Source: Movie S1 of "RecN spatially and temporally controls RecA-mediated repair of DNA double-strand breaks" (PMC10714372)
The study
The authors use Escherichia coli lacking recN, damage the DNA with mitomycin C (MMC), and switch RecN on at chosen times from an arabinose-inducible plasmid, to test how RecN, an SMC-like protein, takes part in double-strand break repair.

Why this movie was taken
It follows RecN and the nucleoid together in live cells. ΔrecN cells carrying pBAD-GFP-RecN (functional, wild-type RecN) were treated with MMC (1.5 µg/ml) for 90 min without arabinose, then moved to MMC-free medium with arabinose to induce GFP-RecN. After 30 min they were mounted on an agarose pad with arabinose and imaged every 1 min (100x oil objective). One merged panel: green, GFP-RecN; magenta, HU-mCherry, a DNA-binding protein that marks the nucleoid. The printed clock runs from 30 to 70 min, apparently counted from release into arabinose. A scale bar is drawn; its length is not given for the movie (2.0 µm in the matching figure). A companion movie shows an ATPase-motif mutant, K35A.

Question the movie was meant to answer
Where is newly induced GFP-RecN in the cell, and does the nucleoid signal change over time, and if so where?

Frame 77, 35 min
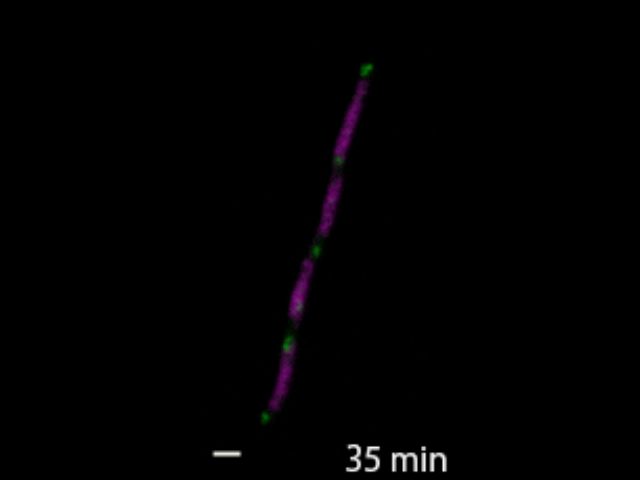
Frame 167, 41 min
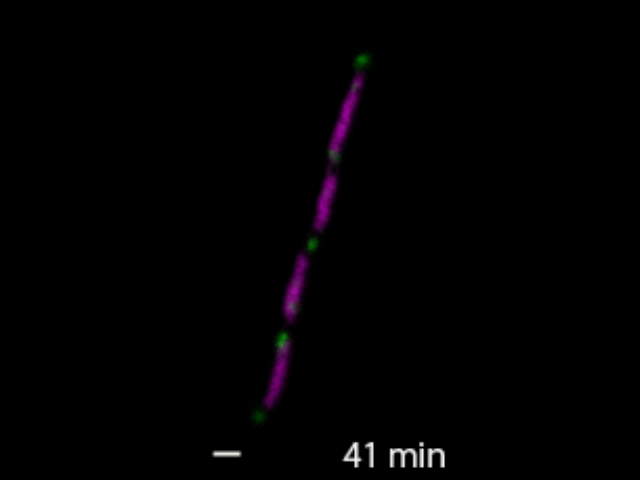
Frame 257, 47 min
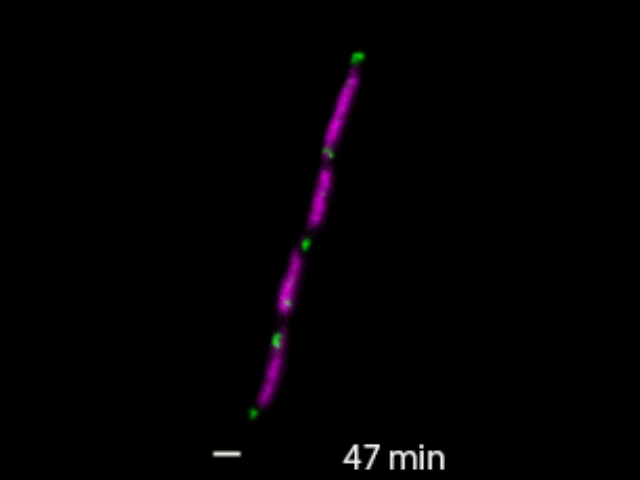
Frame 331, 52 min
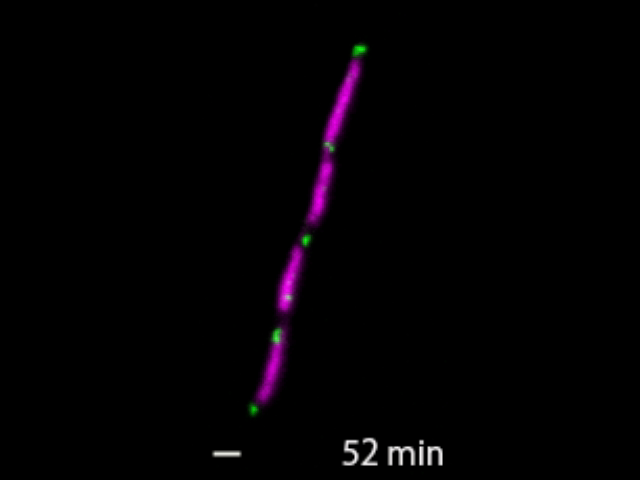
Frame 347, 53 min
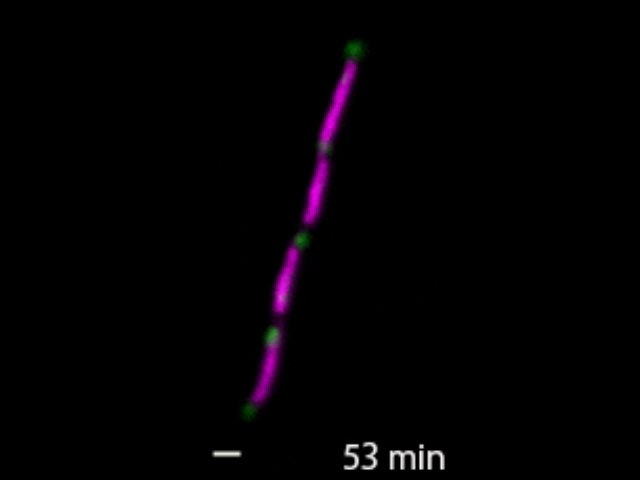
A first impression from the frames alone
RecN caps the inward-facing ends of both outer nucleoids, and the inner nucleoids extend outward to meet it: a mirror-symmetric arrangement. Seen: by 32-35 min the first-gap RecN cluster abuts the inner end of the first nucleoid, and the last-gap cluster abuts the inner end of the fourth. In both gaps the empty part lies on the midcell side of the cluster. Later the second nucleoid approaches the first cluster, and the third sends a tapered dim end toward the last cluster. The notes treat each gap separately and do not state this symmetry. Inference: RecN may sit at a defined chromosome end, such as a shared locus or a break-rich region near a stalled fork or the terminus, and an inner sister may be drawn to or grow toward it. A quarter-position envelope site offset from the DNA gap would look the same. This is one cell with two gaps, so chance is possible.

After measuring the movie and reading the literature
RecN sits off-centre in two nucleoid gaps
In one DNA-damaged bacterium, the repair protein RecN sat against the midcell-facing end of both outer DNA masses (2 of 2 outer gaps), but the DNA did not then spread in a mirror pattern, and two gaps in one cell cannot rule out chance.

The claim needs two things: RecN at matching ends of both outer nucleoids, and both inner nucleoids growing toward it. The second came out against the claim in one of two gaps. The test that would settle the first, many four-nucleoid filaments with ori and ter labels, cannot be run on one wild-type cell.

The cell is a filament with four nucleoids, three gaps, and GFP-RecN in each gap and at both poles. I registered one HU and GFP profile per minute to the GFP spots.

The placement is real in 2 of 2 outer gaps. At 31-34 min the first cluster lies 4 px from the first nucleoid and 20 px from the second; the last lies about 5 px from the fourth and 28 px from the third. The emptiest point is on the midcell side in 26 of 30 and 30 of 30 minutes to 59 min. The offsets point in opposite directions, so a channel shift cannot make both, and GFP bleed is small.

The mirrored movement fails. From 36 to 52 min the second nucleoid advances on the first cluster at 0.57 px/min, but the third does not approach the last cluster at any of three thresholds. HU beside that cluster rises from 0.10 to 0.37 of plateau while the band next to the third nucleoid falls. The third nucleoid extends first from its other end.

Some measurements cut the other way. The third nucleoid came closer at 32-41 min, while its other end receded, which looks like a shift. The fourth nucleoid's inward growth shows at a 30% threshold but not at 50 or 60%. At 52-60 min the third nucleoid does reach outward, at about its inward rate, when six of eight ends are advancing, both pole-facing ends included, and display nears saturation.

The K35A cell shows the placement in 0 of 2 outer gaps; it is a mutant with another layout, so this is weak. Two sides both falling outward has chance one in four if independent. A chromosome end, a quarter-position site and exclusion from dense DNA remain untested and inseparable; clusters and gap centres both lie near quarters.

The source reports foci in gaps including edges, with HU recovering there. Its Fig. 5B shows this cell; Fig. 4B scores gap, pole or nucleoid, not which end. RecN-dependent nucleoid merging after MMC is known (PMC5343486). What remains is a small placement detail in one cell.

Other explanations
1. RecN marks a defined inner chromosome end (shared locus, stalled fork, break-rich region). For: 2 of 2 outer gaps, steady. Against: one cell, no locus label, 0 of 2 outer gaps in K35A. About 0.1.
2. RecN is held at envelope or quarter positions and the DNA gap is offset. For: clusters lie at about 0.262, 0.513 and 0.788 of the distance between polar foci, steady during growth. Against: gap centres (0.284, 0.503, 0.757) are near quarters too, and the last cluster is further from 0.75 than its gap centre. Not separable; about 0.1.
3. GFP-RecN assemblies are excluded from dense DNA, as at poles. For: polar foci in both movies, which the paper says form independently; aggregates are confined to nucleoid-free space (PMC3636022). Against: small foci also sit on nucleoids, GFP-RecN complements (Fig. S2A), and exclusion does not say which edge. About 0.1 alone; may coexist with the best explanation.
4. Misregistration, bleed or blur. Against: opposite-signed offsets, weak bleed, blur test. Under 0.03 for the placement; display compression contributes to late filling.

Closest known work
Nearest opened: PMC10714372 (source), same cell, gap/edge RecN and HU recovery; no nucleoid-end polarity or order of edge advance.
PMC5343486 (opened): MMC causes RecN-dependent regression of segregated sister foci and merging of HU-mCherry nucleoids, frequent near oriC, rare near ter. Same: nucleoids come together with RecN. Differs: RecN present from the start, loci tracked rather than RecN position; no gap-edge asymmetry in the passages read.
PMC13235916 (opened): GFP-RecN foci on nucleoids, nothing on ends in the passages read.
PMC6374313 (opened): CrfC at nucleoid poles, cell-pole-proximal edges, also in elongated cells; a different protein and mostly the opposite edge.
PMC3636022 (opened): aggregates in nucleoid-free space.
Left as new: the one-sided placement and uneven filling, in one cell.
Search listing only, not opened: PMC4592062, PMC6028544, PMC8443446, PMC12462666.

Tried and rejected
The first axis trace ran into the clock text and was replaced; its HU totals are not used. Each nucleoid was normalised to its own plateau so that brightening would not pose as edge motion. The a check tracker mis-locked on the two pole-facing ends; those slopes are replaced by a check. Blur did not explain the first-gap advance. Figs 4 and 6 were too coarse to score nucleoid ends.

